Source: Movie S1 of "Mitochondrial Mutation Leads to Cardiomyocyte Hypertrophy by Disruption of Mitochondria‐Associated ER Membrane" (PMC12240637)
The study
The authors reprogram skin fibroblasts from a patient carrying the mitochondrial DNA mutation m.3243A>G into induced pluripotent stem cells (iPSCs), differentiate them into cardiomyocytes, and compare lines with no mutation (WT), a high mutation load (HM, about 80%) and a load lowered with mito-TALENs (LM, about 30%).

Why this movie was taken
It is one of three recordings of living cultures, one per line, used to compare spontaneous activity. This one shows the WT line, the mutation-free control from the same patient. Cells were grown on coated dishes; experiments generally used day 30 of differentiation, but the day for this movie is not stated. The frames look like unlabelled transmitted light, with no fluorescent marker mentioned; the optics are not stated. There is one panel, with black borders at the sides, and no printed clock or scale bar. The file has 303 frames; real frame interval and magnification are not given.

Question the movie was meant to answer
Do the mutation-free cardiomyocytes move spontaneously and, if so, where in the field, how often, how regularly and how strongly?

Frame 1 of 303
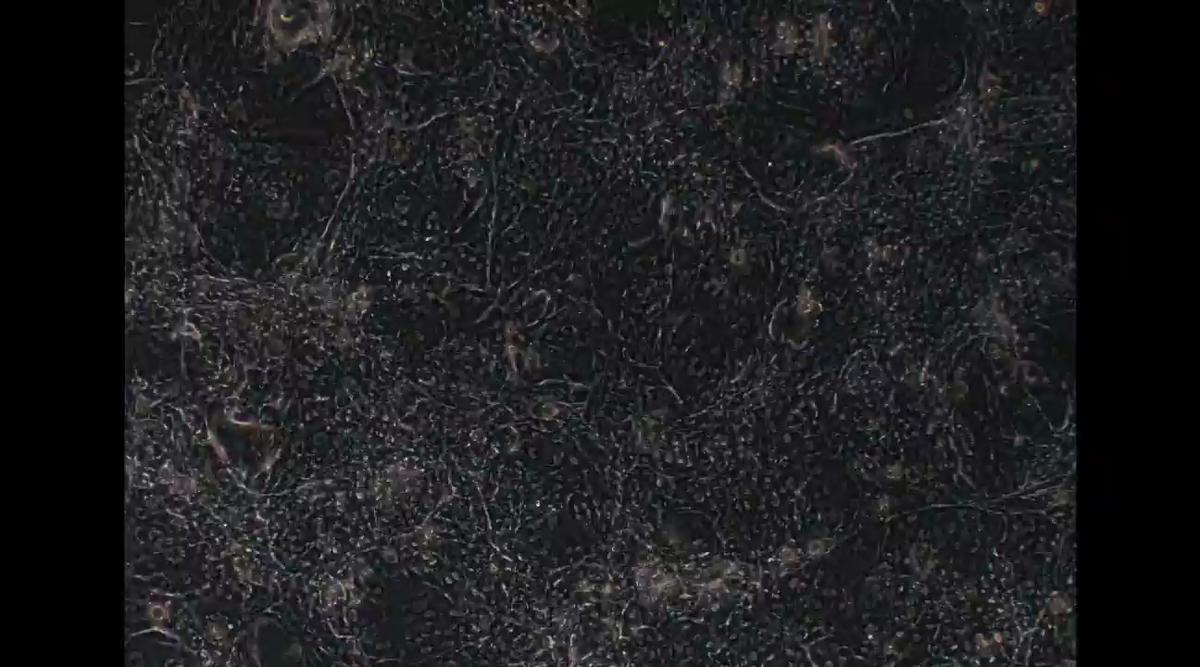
The heart cells have grown into a crowded, nearly continuous sheet on the coated dish, which gives them the physical contact needed to beat as a tissue. Small refractile cell bodies and edges fill most of the field, fibre-like strands run between regions, and scattered brighter, thicker clumps are probably piled-up cells. In the left part of the sheet, strands border a sparser-looking area and frame a triangular gap, as if the tissue there is under tension. Without a marker, I cannot tell cardiomyocytes from the non-muscle cells that often accompany them.

In iPSC-derived cardiomyocytes generally, immature cells depolarise on their own. Calcium entry triggers further release from internal stores, sarcomeres shorten, and gap junctions pass the excitation to neighbours. Relaxation follows as calcium is pumped away, and both pumping and cross-bridge cycling use ATP, largely from mitochondria. The m.3243A>G mutation alters a mitochondrial leucine tRNA and can impair the respiratory chain, so beating is a plausible functional readout. This mutation-free line, from the same patient, sets the baseline.

A single frame cannot show whether the sheet is resting or contracting. Movement of strands and clumps relative to this frame, and their return, will reveal where, how often and how strongly it beats.

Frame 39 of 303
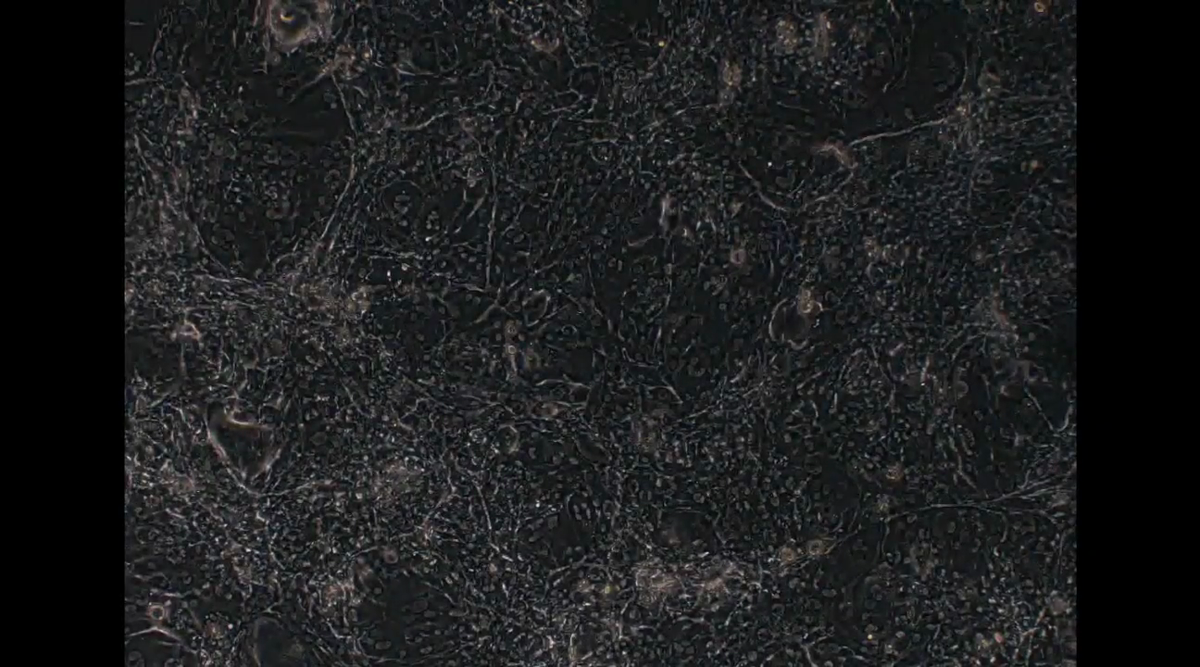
The cardiomyocytes are beating, weakly and in patches. Two contractions pass here, with shortening greatest near frames 14 and 34, and the tissue is letting go again at frame 39. Each time, small bodies and fibres move toward several separate centres and then return: in the dense tissue beside the triangular gap, along the margin of the sparse area above it, in a patch next to the large lower clump, beside the cavity-like structure and in the lower right. The movement is only about a tenth of a small cell body's width, so it is easily missed by eye. The first few frames are repeats and show nothing.

Inward pull followed by recoil at many sites in near unison is what electrically coupled cardiomyocytes should produce: calcium release lets sarcomeres shorten, and calcium removal lets the tissue spring back. Between the centres the sheet is slightly stretched, so the total area hardly changes.

The triangular gap's upper rim changes in tone without following this rhythm, so it reports image fluctuation rather than a beat.

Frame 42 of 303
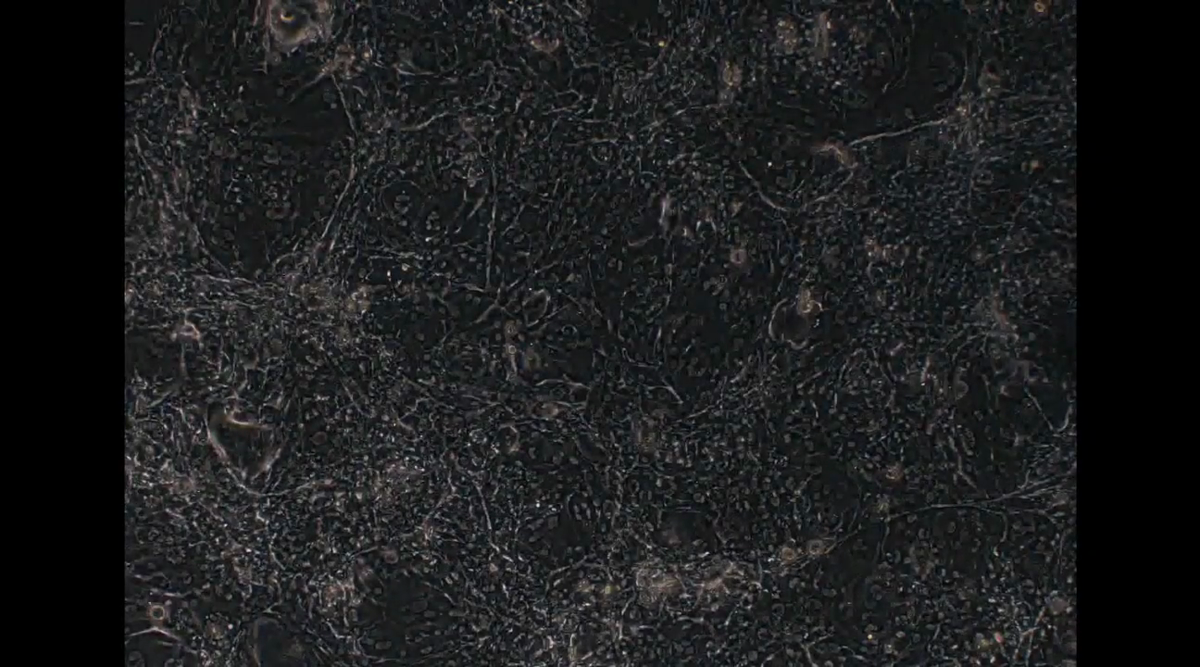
The sheet is relaxing from its second beat. Over these few frames the contracting patches, especially the dense tissue beside the triangular gap and the patch near the large lower clump, spread back outward almost to their resting positions. Most of the return appears at frame 42 because the compressed video refreshes there, so its suddenness is not the true speed of relaxation.

As relaxation ends, cytosolic calcium is probably falling as it is pumped back into the stores and out of the cell, cross-bridges detach, and stretched matrix and neighbouring cells pull the tissue back. Both pumping and detachment use ATP.

The thick strand and piled-up cells above the gap hardly move. They lie between contracting centres, where opposing pulls are small or cancel, or they may contain non-muscle cells. Judged from them alone, the sheet would look still.

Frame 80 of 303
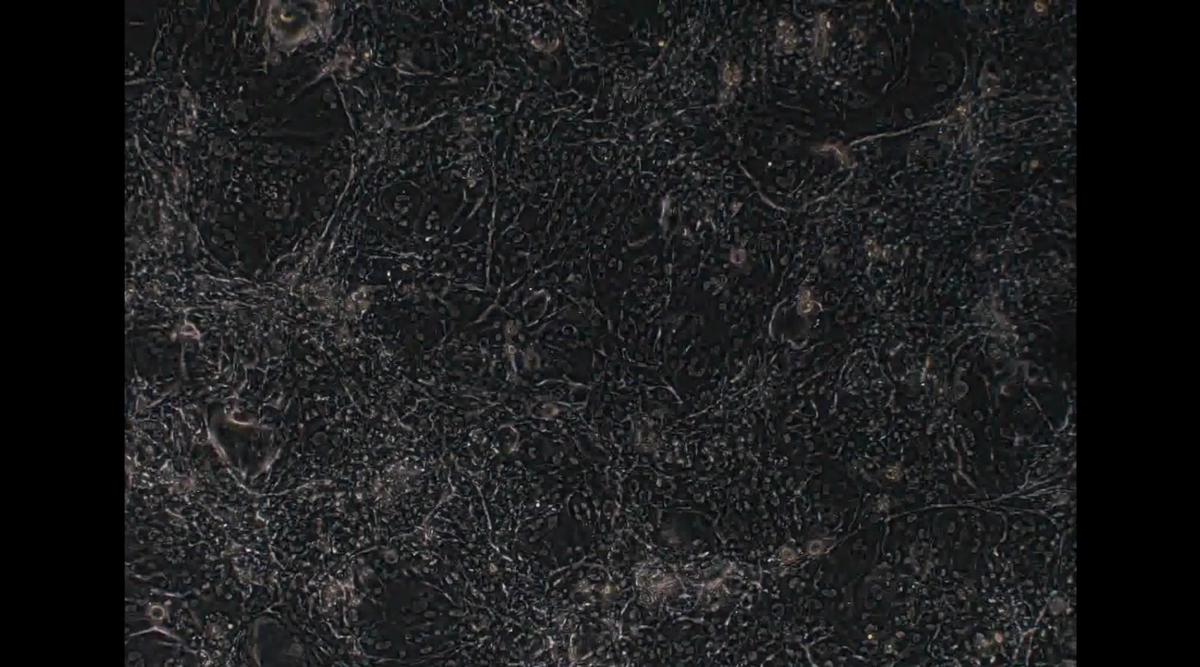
The sheet completes two more beats. Starting relaxed, the same patches draw inward to a maximum near frame 55, let go by about frame 65, shorten again to a maximum near frame 74 and are relaxing once more at frame 80. The beats follow the previous one at intervals of about 21 and 19 frames, which suggests a steady pacemaker drive rather than scattered, independent twitches.

The same centres are used each time. The tissue beside the triangular gap, the margin of the sparse area and the lower patch rise and fall almost together, as expected if gap junctions spread excitation through the sheet. Around frame 55 the clumps along the upper edge have already sprung back while these patches are still shortened, so the field does not beat in perfect unison.

The gap's lower tip is tugged by a small amount in the same rhythm, whereas its upper rim is not. The strands above it shift only slightly, held by the dish and by their neighbours.

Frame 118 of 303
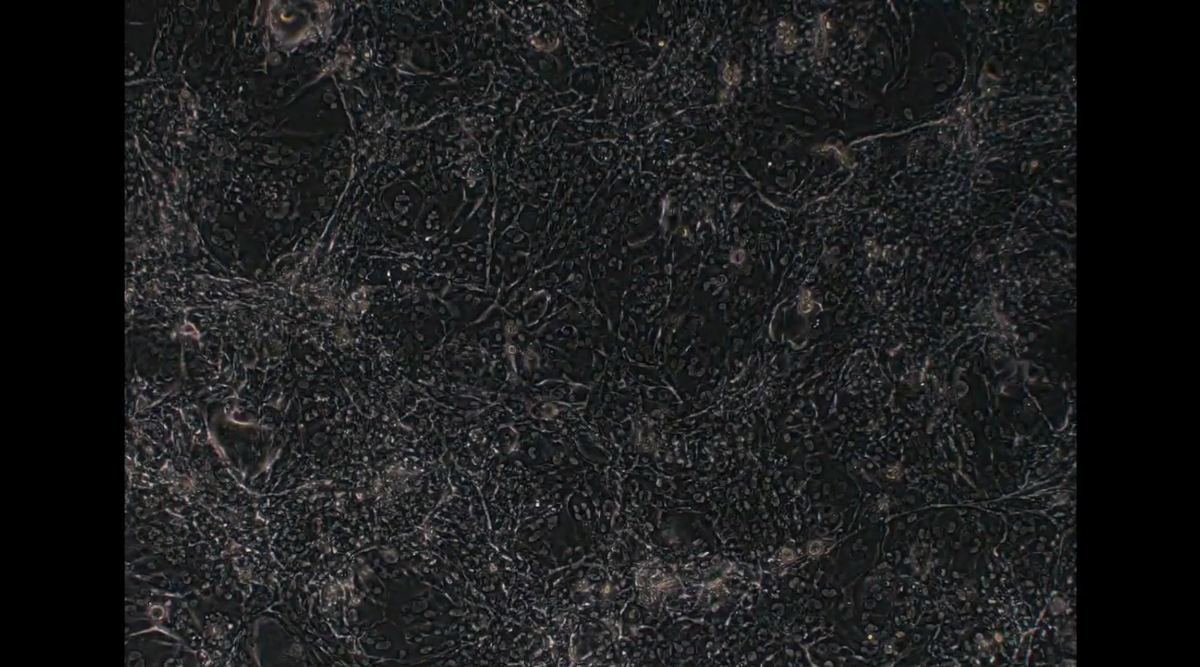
The sheet beats twice more, with shortening greatest near frames 94 and 115, and the interval ends with much of the tissue still shortened. The spacing remains about 20 frames, so the rhythm is regular so far. The tissue beside the triangular gap moves inward and recoils by the same small distance as in earlier beats, giving no sign of fatigue or recruitment.

At frame 118 the clumps along the upper edge have already relaxed and the lower-right tissue is letting go, while the patches beside the gap and near the large lower clump are still held short. This order probably reflects excitation reaching the upper region first, though differences in calcium handling could also make some patches relax earlier. In other iPSC-cardiomyocyte sheets, excitation crossed in one direction while contraction began at several sites [PMC7511828].

Cells keep their neighbours and show no crawling or rounding up. The file therefore spans a time suited to counting beats, not tissue remodelling.

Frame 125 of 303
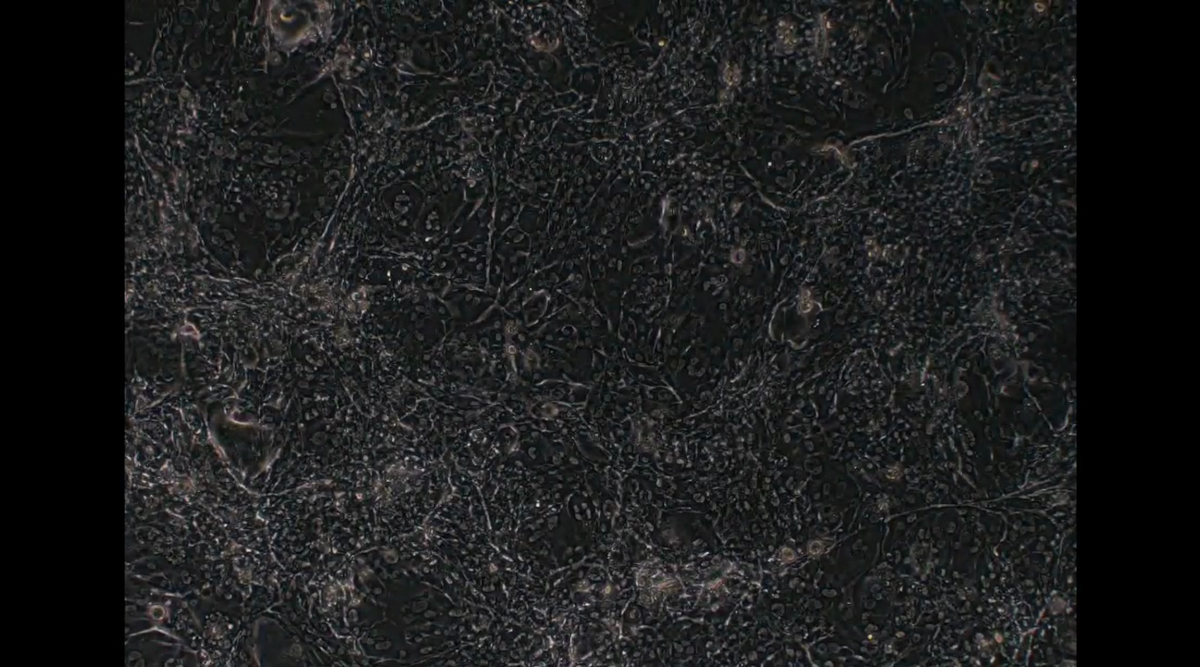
The sheet relaxes from its sixth beat through this short run. The dense tissue beside the triangular gap, the margin of the sparse area and the patch near the large lower clump begin shortened and spread back outward, reaching the resting position by frame 125. Relaxation therefore takes several frames, a good part of the roughly 20-frame cycle, even though each small step is hard to see.

This is the phase in which calcium is probably being returned to the stores and pumped out, cross-bridges let go, and the elastic recoil of stretched neighbours and adhesions restores the sheet. The stretch of tissue between contracting patches eases at the same time.

The strands and piled-up cells above the gap, and the gap's upper rim, scarcely take part. They lie away from the contracting centres, so their stillness does not mean the cardiomyocytes are at rest throughout.

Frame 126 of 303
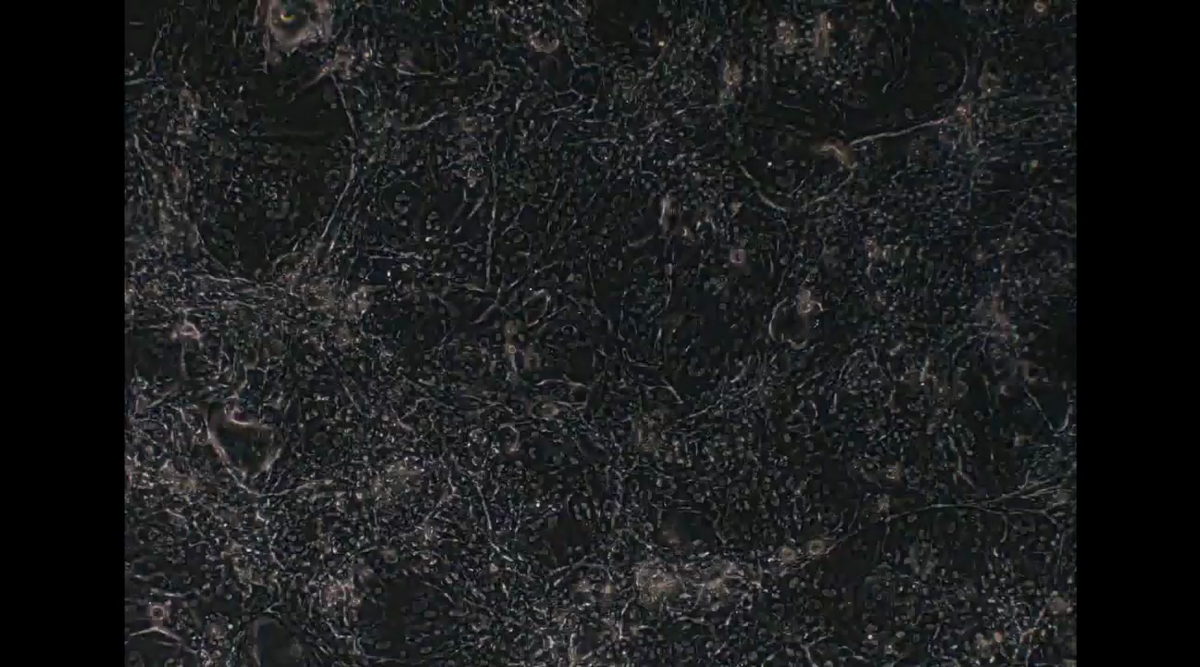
The seventh beat is starting, and it does not start everywhere at once. In this fully redrawn frame the clumps along the upper edge are already drawn inward, the patches beside the cavity-like structure and in the lower right are about halfway, and the tissue beside the triangular gap and along the margin of the sparse area has only begun to move.

That order suggests excitation reaches the upper and right-hand tissue first and then spreads through coupled cells toward the gap. A difference in how quickly local calcium release becomes force could give the same pattern, and only voltage or calcium imaging would separate them.

Cell outlines grow fainter across the whole field because the video encoder refreshes here, and the refresh also gathers several frames of movement into one step. It cannot explain inward displacement that differs from patch to patch. The gap's smoother-looking rim belongs to the refresh and not to the beat.

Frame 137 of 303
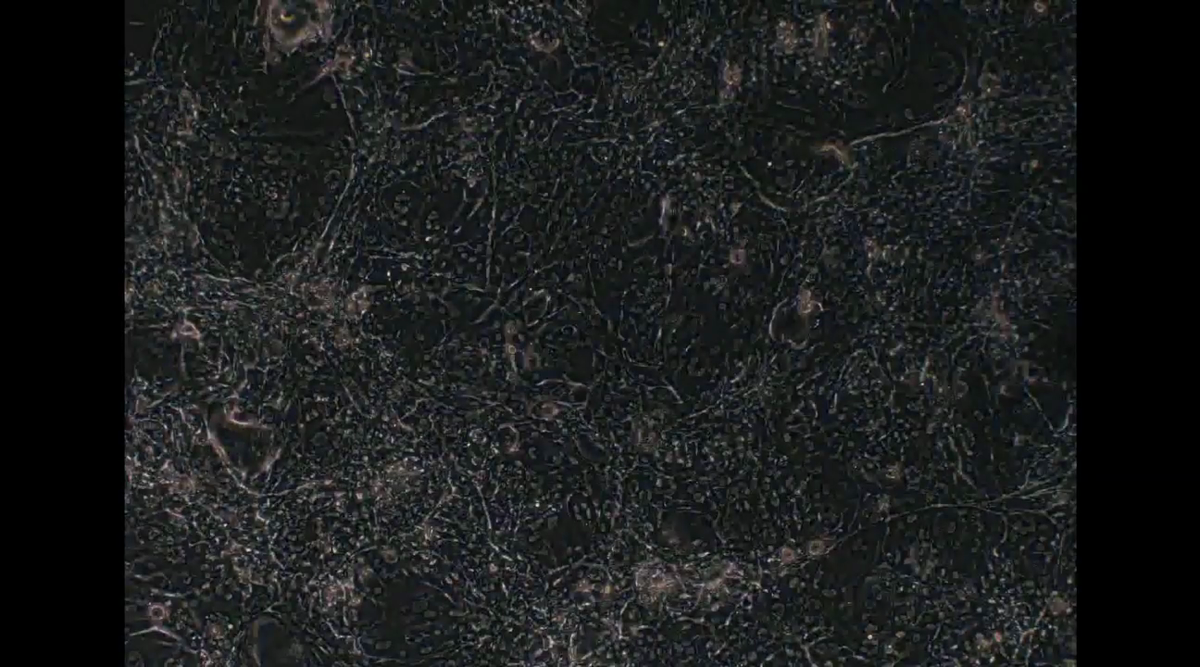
The seventh beat runs through its contraction. The tissue beside the triangular gap, the margin of the sparse area and the patch near the large lower clump move inward, pass the halfway point near frame 128, reach full shortening by about frame 133 and stay shortened to frame 137. Shortening and hold together fill about half of the beat cycle.

The clumps along the upper edge, which had moved first, are already easing back by the end, so the later patches hold while the earlier ones relax. A sheet contracting slightly out of step loses some net pull, because one region can stretch another. This may partly explain why displacements are so small, alongside adhesion to the dish and any non-muscle cells between patches.

The piled-up cells and strands above the gap barely shift, and the gap's upper rim still does not follow the rhythm.

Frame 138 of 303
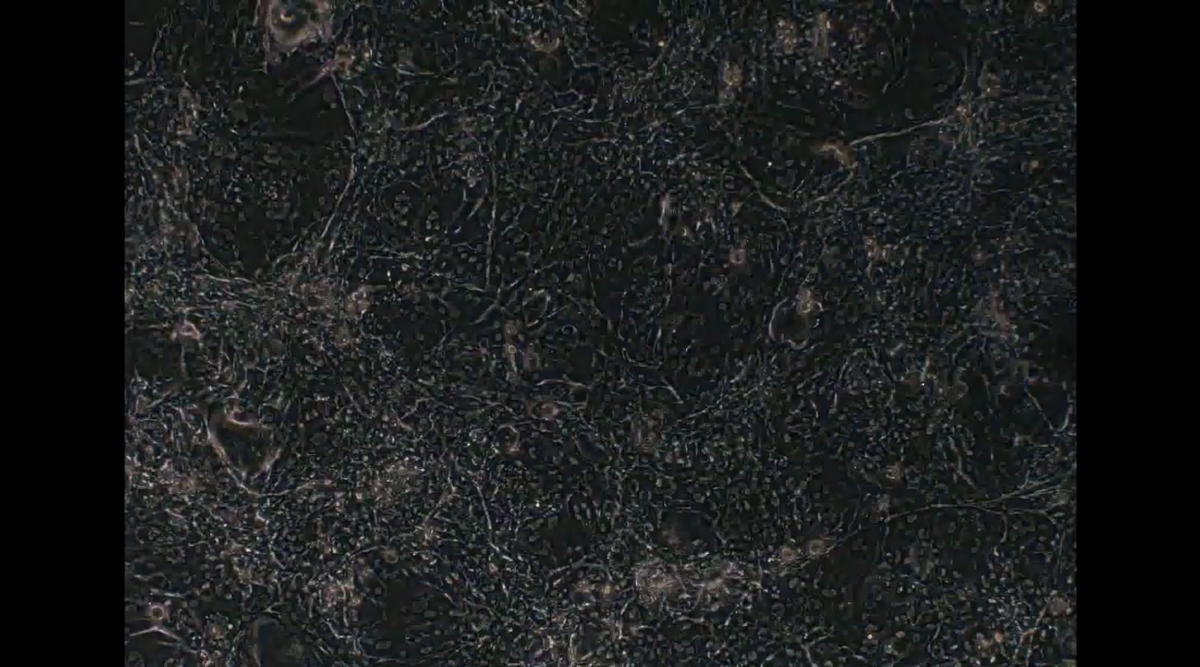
The sheet is letting go of its seventh contraction. The patches beside the triangular gap, beside the cavity-like structure, near the large lower clump and in the lower right all shift outward together. The clumps along the upper edge and the right-hand tissue have gone farthest toward rest, and the tissue around the gap lags, matching the order in which they shortened.

Relaxation that repeats the order of contraction is expected when a wave of excitation passes through coupled cells with broadly similar calcium transients. The outward direction is the biological signal here. Its abruptness is not, since an encoder refresh falls on this frame, sharpens fine outlines and gathers several frames of motion.

The cavity-like structure and the two rounded cells by the long strand move only slightly with their surroundings, as passive landmarks pulled by neighbouring muscle would.

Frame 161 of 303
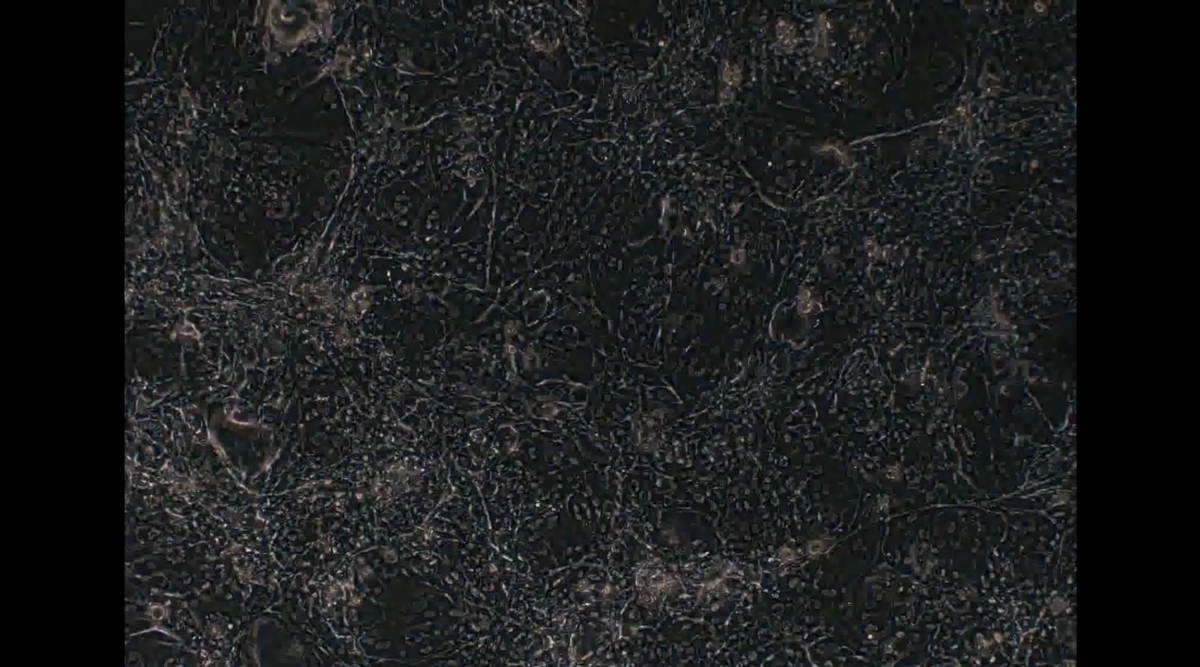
The sheet rests and then completes most of its eighth beat. The patches stay relaxed until about frame 148, move inward to full shortening near frame 155 and are roughly halfway back by frame 161. The previous maximum lay about 20 frames earlier, so the rhythm has held to about the midpoint of the recording.

The tissue beside the triangular gap, along the margin of the sparse area and near the large lower clump moves about as far as in earlier beats. Repeated shortening of similar size implies that calcium cycling and ATP supply keep up with this work, but the movement does not measure either one.

The slight change in the gap's upper rim has no relation to the beat, while tissue beside the gap does contract. The rim is simply a poor place to watch.

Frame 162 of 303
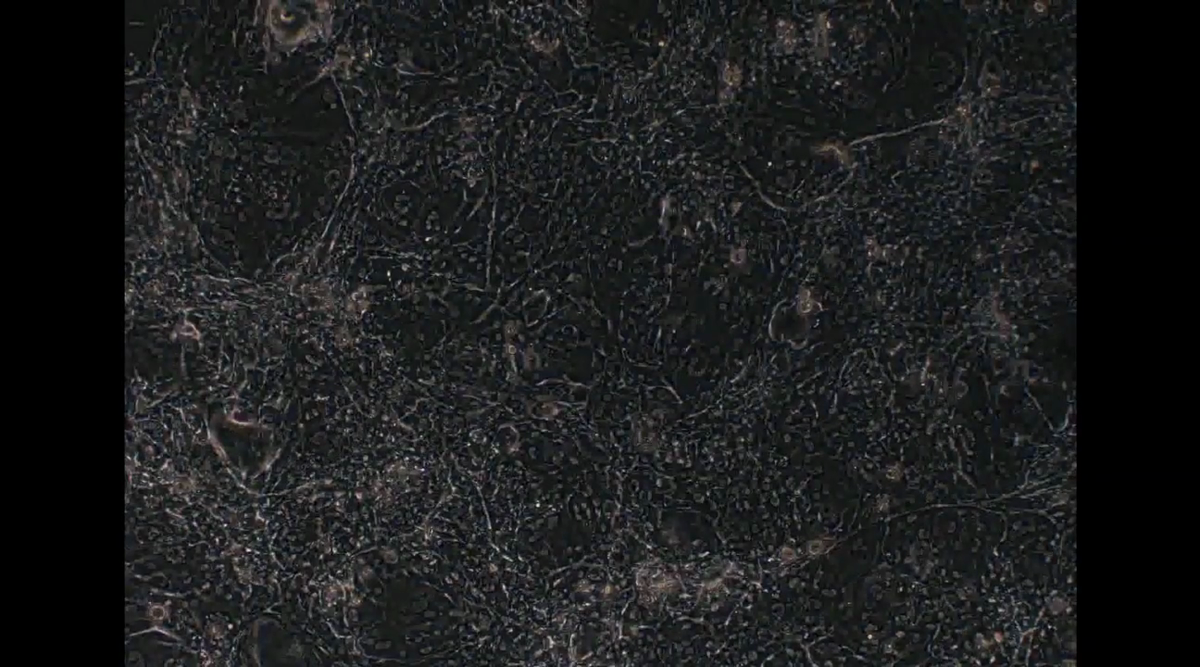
The sheet finishes relaxing from its eighth beat. In this single step the patches beside the triangular gap, along the margin of the sparse area, near the large lower clump and in the lower right all return outward to their resting positions, with the movement gathered into one frame by another encoder refresh.

Refreshes can bring either phase of the beat suddenly into view. At frame 126 the tissue moved inward, whereas here and at frame 138 it moves outward, so the direction follows the heart cells' cycle and not the encoding.

With cross-bridges mostly detached, the sheet is probably held by junctions, matrix and dish adhesions until pacemaking cells depolarise again. The cavity-like structure, its clump and the two rounded cells shift only slightly with their surroundings.

